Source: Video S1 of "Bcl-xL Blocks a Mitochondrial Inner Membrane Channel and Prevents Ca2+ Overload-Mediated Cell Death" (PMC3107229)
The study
The authors use the calcium ionophore ionomycin to overload SH-SY5Y human neuroblastoma cells with calcium, and test how mitochondria and cell survival respond in cells carrying an empty vector (SH-SY5Y/Neo) or stably over-expressing the protein Bcl-xL.

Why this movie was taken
It is the control-line recording, showing living SH-SY5Y/Neo cells exposed to 2 µM ionomycin. The cells are loaded with TMRM (red), a dye that accumulates in mitochondria according to their membrane potential; the authors read its brightness in mitochondria-rich cytoplasm against the nucleus, taken as background. Single panel, widefield epifluorescence, 100× oil objective. The methods describe stacks of 10 Z-planes (250 nm thick) at each time point, to allow for mitochondria moving out of focus. Frames are stated to be 15 s apart over 10 min, but the file has 49 frames, so the exact span is unsure. The moment ionomycin was added is not marked; no clock or scale bar is shown.

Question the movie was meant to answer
Does the TMRM signal change in control cells exposed to ionomycin, and if so how, when and where in the cell?

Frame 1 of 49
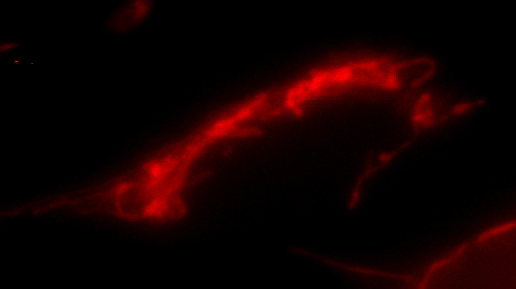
The mitochondria of this neuroblastoma cell are polarised: TMRM, a membrane-permeant cation, is concentrated in them, while the large dark area they curve around, most likely the nucleus, holds very little. Respiratory-chain proton pumping normally maintains this voltage, negative inside, which drives ATP synthesis and also pulls calcium into the matrix through the uniporter. The mitochondria form a dense crescent along one side of the nucleus, with threads and loops at its ends, a sparser string on the opposite side, and thin filaments extending into a tapering process. The long threads argue against wholesale fragmentation at this point, although in the thick bundles widefield blur hides where one mitochondrion ends and the next begins.

Ionomycin carries calcium across membranes, raising it in the cytosol from outside and from internal stores. The experiment asks whether mitochondria without extra Bcl-xL keep their voltage under that load. Overload can open the permeability transition pore in many cells, which would let TMRM leak out, but nothing here shows that yet. The addition time is unmarked, so this may or may not be a true baseline. A neighbouring cell, partly in view, has a bright edge and a weaker diffuse interior signal; whether it is less polarised or simply thicker and out of focus cannot be judged from one frame.

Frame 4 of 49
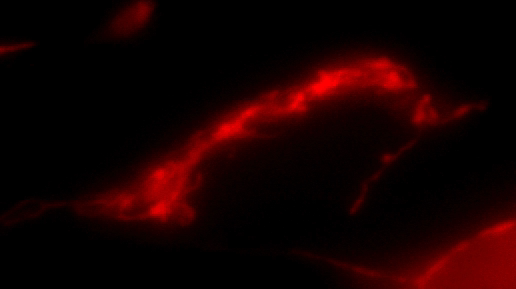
The central cell's mitochondria are still polarised and mobile after about 45 s by the stated interval. TMRM remains concentrated in their threads and the nuclear region stays dark, so there is no sign of dye escaping. The loop at one end of the perinuclear crescent drew back against the bundle within the first interval, mitochondria have closed the gap in the middle of the crescent, and a thin loop now shows in the tapering process. Such movement probably reflects transport along microtubules and flexing of the network, with some focus drift; calcium high enough to arrest mitochondrial motors, as known in neurons [PMC4211407], has apparently not stopped it here.

The neighbouring cell differs in degree: its diffuse interior signal more than doubles, fastest in the first interval, and its edge brightens too. A distant fragment of another cell also gains about two thirds. Mitochondria releasing TMRM could fill the neighbour's interior, but a gain shared by edge, interior and a distant cell fits continued dye uptake or a focus change as well. So this is not yet evidence that the cells are answering calcium at different times.

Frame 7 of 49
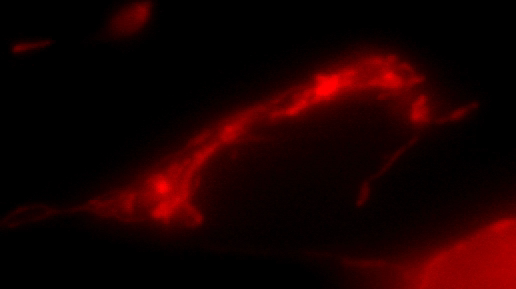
The central cell's mitochondria still hold most of their TMRM, but the first hint of dye leaving them may be appearing. The nuclear region and nearby cytoplasm have gained a very faint haze by this frame. A modest fall in voltage would release dye this way. The haze gains most on the bundle side of the nucleus and least toward the brightening neighbour, so the neighbour's glare is at most a minor source; blur from the bundle, dye uptake or a focus shift could still contribute. The middle of the perinuclear bundle dims and resolves into separate strands, but both ends keep their brightness, so that change is more likely mitochondria shifting or leaving focus than losing voltage.

The network is also remodelling. A compact bright body stands out near the base of the tapering process, and the string across the nucleus loses its side bead as its tip thickens. These are probably mitochondria clustering, folding or beginning to round up; long threads persist, so general fragmentation has not occurred.

In the neighbour, the bright edge stops brightening and loses contrast as the interior keeps rising. That favours redistribution of TMRM from mitochondria into cytosol, without excluding changes in focus or thickness.

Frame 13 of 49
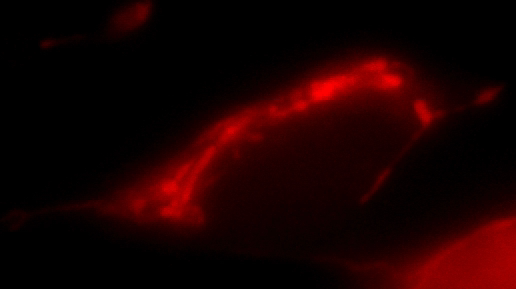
The central cell's mitochondria still hold most of their TMRM about three minutes in, but the dye is slowly appearing outside them. The haze over the nucleus deepens gradually while the perinuclear bundle stays bright, its middle recovering from the earlier dip. That fits a small, partial fall in voltage rather than abrupt opening of the permeability transition pore. Because the nucleus gains without a matching loss, the cell's total signal rises. In cultured neurons, TMRM packed into mitochondria is partly quenched and brightens on release [PMC3587568], which would do this; slow dye uptake or a focus change remains possible. The neighbour has stopped brightening and dims slightly, so its glare cannot be the source.

Mitochondria also keep moving. Beyond the nucleus, the string pulls straight, and a mitochondrion in the thin process there travels outward, stretching its connection to the cell body. In the opposite process, the open loop collapses to a small terminal knot. In a distant cell's process, a rod, probably a mitochondrion, slides most of its own length toward that cell's brighter part. Motor transport therefore probably continues, still lacking calcium arrest, although the distant process could itself be retracting. The bundle becomes beaded in places, but straight rods persist near the tapering base, so fragmentation is at most local.

The neighbour's edge now blends into its interior, consistent with its mitochondria having released much of their dye earlier.

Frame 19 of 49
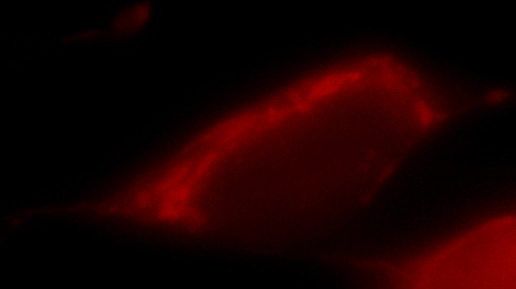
The central cell's mitochondria are now clearly losing voltage, and the loss is spread across the cell. Over about 90 s the perinuclear bundle dims step by step while the nuclear region brightens, so TMRM is moving from the matrix into cytosol and nucleus. The cell's total signal changes little meanwhile, as redistribution predicts. Bleaching alone would not raise the nuclear signal, and the neighbour dims, so its glare cannot explain the rise.

The bundle loses about a third of its signal at the end near the thin process and about a sixth elsewhere. Mitochondria in the string across the nucleus and in both processes fade too, so the depolarisation is not confined to the crowded bundle. Some defocus probably adds to the loss of detail, since strands and beads blur together. The bundle still stands out from the nucleus, so some voltage probably remains.

The gradual course fits a growing calcium load shunting the proton gradient, or pores opening in different mitochondria at different times; TMRM cannot separate these. The mitochondrion in the thin process has slowed to about a third of its earlier pace, possibly because calcium or falling ATP is hindering transport. The rod in the distant cell's process still advances at most of its earlier speed, so motion has not stopped everywhere.

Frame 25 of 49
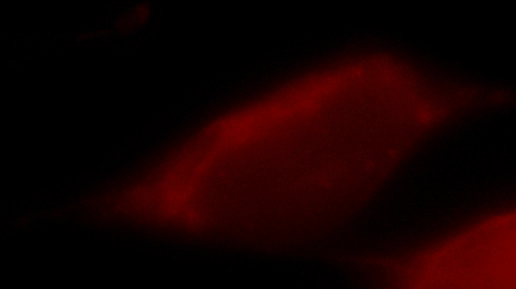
The central cell's mitochondria continue to depolarise, and TMRM is approaching an even spread through the cell. The ends of the perinuclear bundle dim by about a third while its middle, already merged into a diffuse band, fades by only a tenth. The nuclear region gains a little, then levels off about 75 s into the interval and begins to slip. The contrast between bundle and nucleus falls from about twofold to little over a third, though the remaining bright band suggests residual voltage or simply thicker cytoplasm.

The loss remains cell-wide: mitochondria in both processes fade nearly to the surrounding level. The string across the nucleus loses its contrast until only the cell's margin is left there. Small dots lie beside it, over the nucleus. At least two were already separate while the string was still continuous, so they are not simply its fragments. They may be rounded mitochondria, since ionomycin increases mitochondrial fission in other cells [PMC4755738], or vesicles.

The bundle loses more signal than the nucleus gains, and the whole cell now dims by about a seventh. Released TMRM is diluted into a large volume, and some probably leaves the cell if the plasma membrane also depolarises. Bleaching could contribute, since the already diffuse neighbour dims too.

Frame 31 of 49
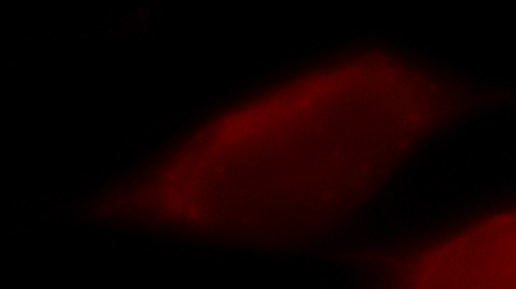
The central cell's mitochondria lose little further TMRM relative to the rest of the cell, so the main depolarisation is probably largely over. The perinuclear region fades to a smooth band, and the nuclear region, no longer gaining dye, dims by about an eighth. Along most of the band the contrast with the nucleus stays nearly constant, so band and nucleus are now fading together. Only at the base of the tapering process does the band fade faster, nearly to the nuclear level; mitochondria there may be releasing the last of their dye. Redistribution from matrix to cytosol and nucleus is therefore nearly finished. The shared dimming, which the diffuse neighbour also shows, may reflect dye leaving across a depolarised plasma membrane, or bleaching. No recovery of voltage is visible.

The mitochondria in both processes become almost indistinguishable from their surroundings, and a fragment of another cell, far from this one, also fades nearly to background. This suggests the loss is not peculiar to one cell, though thin parts also drop out of view first.

Faint dots over and beside the nucleus persist and shift slightly. They could be rounded mitochondria retaining some voltage, or dye-holding vesicles such as lysosomes. The residual band may be just thicker cytoplasm or dye bound to membranes, so it does not prove that voltage remains.

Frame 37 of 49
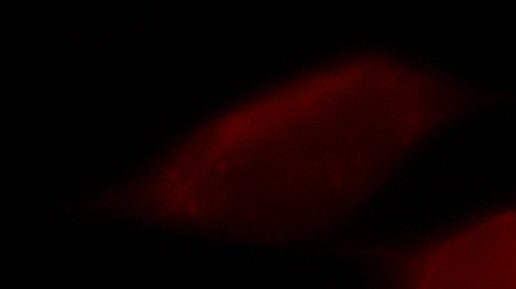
The central cell's mitochondria remain depolarised, with no sign of repolarisation about nine minutes in by the stated interval. The perinuclear band and the nuclear region now dim slowly together, and the neighbour dims at a similar gentle pace. Because the nucleus no longer gains what the band loses, TMRM is no longer mainly moving from matrix to cytosol; the whole cell is losing signal, probably through dye leaving across a depolarised plasma membrane, bleaching, or both. The band fades without releasing any new haze, which supports reading it largely as thicker cytoplasm or membrane-bound dye.

A few small bodies stay visible where the long mitochondria have disappeared. One at the nuclear margin, near the tapering process, becomes slightly clearer and then only jitters, as do others nearby. That resembles passive or confined motion rather than sustained transport. They may be rounded mitochondria with some remaining voltage, or dye-holding lysosomes; TMRM alone cannot tell. The cell keeps its outline, with no visible blebbing or collapse, so mitochondrial voltage loss has not yet led to overt disintegration.

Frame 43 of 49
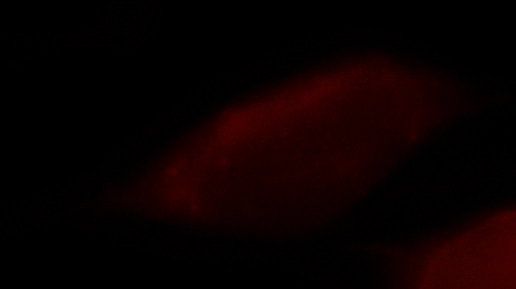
The central cell's mitochondria stay depolarised: no thread or network regains TMRM, and the dye keeps draining from the whole cell. The perinuclear band and the nuclear region each lose about a fifth of their signal in 90 s, as the neighbour does, so the band keeps nearly the same proportion to the nucleus, as expected once the mitochondria have little dye left to release. The lack of rebound suggests that the calcium load, or the damage it caused, is sustained, although ten minutes or so cannot show that the loss is irreversible.

Several small bodies near the base of the tapering process and by the opposite process look sharper at the end, while one over the nucleus comes and goes. Because those that sharpen do so together, a small focus shift is more likely than repolarisation. They stay near their earlier positions, so sustained transport is still not evident. The thin processes and lower margin become harder to see, probably through loss of dye rather than retraction, though slight shrinkage cannot be excluded; no blebs form.

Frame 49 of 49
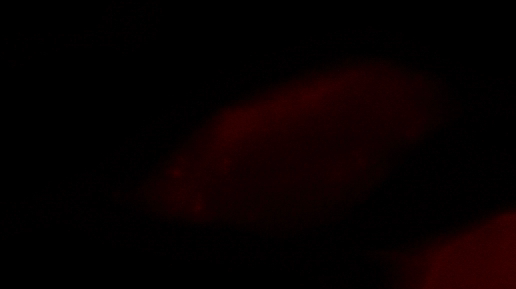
The central cell's mitochondria end the recording depolarised, with no thread regaining TMRM. The perinuclear band and nuclear region dim slowly together, then drop by about a fifth in the last frame alone. That step takes a similar amount from dim and bright parts, and only about 7% from the brighter neighbour, so a change in background level or illumination is likelier than a new mitochondrial event. Slow dye loss across a depolarised plasma membrane, or bleaching, may explain the steadier fading. The small bodies near the tapering process persist almost in place, while the one beside the opposite process comes and goes, so neither shows renewed transport or repolarisation. The cell body keeps its outline without blebs; its processes fade, probably through dye loss.

Overall, TMRM left the mitochondria gradually and cell-wide, mainly between frames 13 and 25, with an early nuclear gain followed by whole-cell fading. That fits sustained calcium overload collapsing the voltage, but the movie alone cannot identify permeability-transition pores, show irreversibility or death, or reveal what Bcl-xL would change. The delay after ionomycin also remains unknown.

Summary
In the central SH-SY5Y/Neo cell, respiratory proton pumping initially holds a voltage across the inner mitochondrial membrane, which concentrates TMRM in long mitochondria beside a dark nucleus (frame 1). By frame 7 (about 1.5 min by the stated interval) the mitochondria have moved and partly clustered, but most remain polarised and only a faint haze lies over the nucleus. The haze deepens to frame 13 with little loss from the bundle. The main mitochondrial loss comes between frames 13 and 25 (about 3–6 min): mitochondria dim throughout the cell while the nuclear region gains dye up to about frame 23, as expected when falling voltage releases TMRM into cytosol and nucleus. The network then merges into a diffuse band. From about frame 25 (6 min) band and nucleus fade together, probably through dye leaving the cell, bleaching, or both. No mitochondrial network regains dye by frame 49 (12 min at 15 s per frame, or 10 min by the stated duration). Sustained calcium overload is a plausible cause, but calcium was not imaged. The cell body shows no blebbing or collapse.

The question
The movie answers this partly. TMRM does change: it leaves mitochondria gradually and cell-wide, from the perinuclear bundle to both processes. Frames 1 and 7 show dye concentrated in mitochondria. About half of the nuclear gain comes by frame 13 and most of the mitochondrial loss after it, so the bundle falls from about four times the nuclear signal at frame 13 to about 1.4 times at frame 25. This redistribution is stronger evidence of depolarisation than dimming, because bleaching would not brighten the nucleus. Frames 37 and 49 show no recovery, but their shared fading is ambiguous. The delay after ionomycin is unknown because its addition is unmarked, and no vehicle control shows that ionomycin was the cause. Only one cell is fully followed. In the companion recording of a Bcl-xL cell the nucleus also gains dye, but the mitochondria-rich region still has about 2.4 times the nuclear signal at its last frame, against about 1.0–1.8 times along the band here. That fits a partial resistance to depolarisation, although one cell of each kind, with different shapes and possibly different display settings, cannot establish it.

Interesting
1. The neighbour's diffuse signal rises more than threefold by frame 7, while the central cell keeps most of its mitochondrial dye. Cells may differ in calcium load or mitochondrial resistance, or the neighbour may be thicker, shifting focus or still taking up dye, as a distant cell fragment also brightens then. Confidence is low to moderate. Image calcium and TMRM together in many cells, with a baseline and marked addition.

2. Mitochondria fold, cluster and travel before most voltage is lost. In the central cell's thin process, outward travel slows to about a third between frames 13 and 19 as the dye leaves, while a rod in a distant cell's process advances almost as fast as before. Calcium or falling ATP may hinder transport locally, or these may be ordinary pauses and process retraction. Confidence is high that they move, low that calcium slows them. Track a voltage-independent matrix marker with and without ionomycin, and inhibit Drp1 to test whether fission contributes to the remodelling.

3. Small bodies outlast the network (frames 37 and 49), and some were separate while the long mitochondria were still visible. They could be rounded mitochondria retaining voltage, or lysosomes holding dye. Their presence is fairly certain, their identity is not. Co-label matrix and lysosomes, then add FCCP: dye lost from matrix-positive bodies would indicate residual voltage.

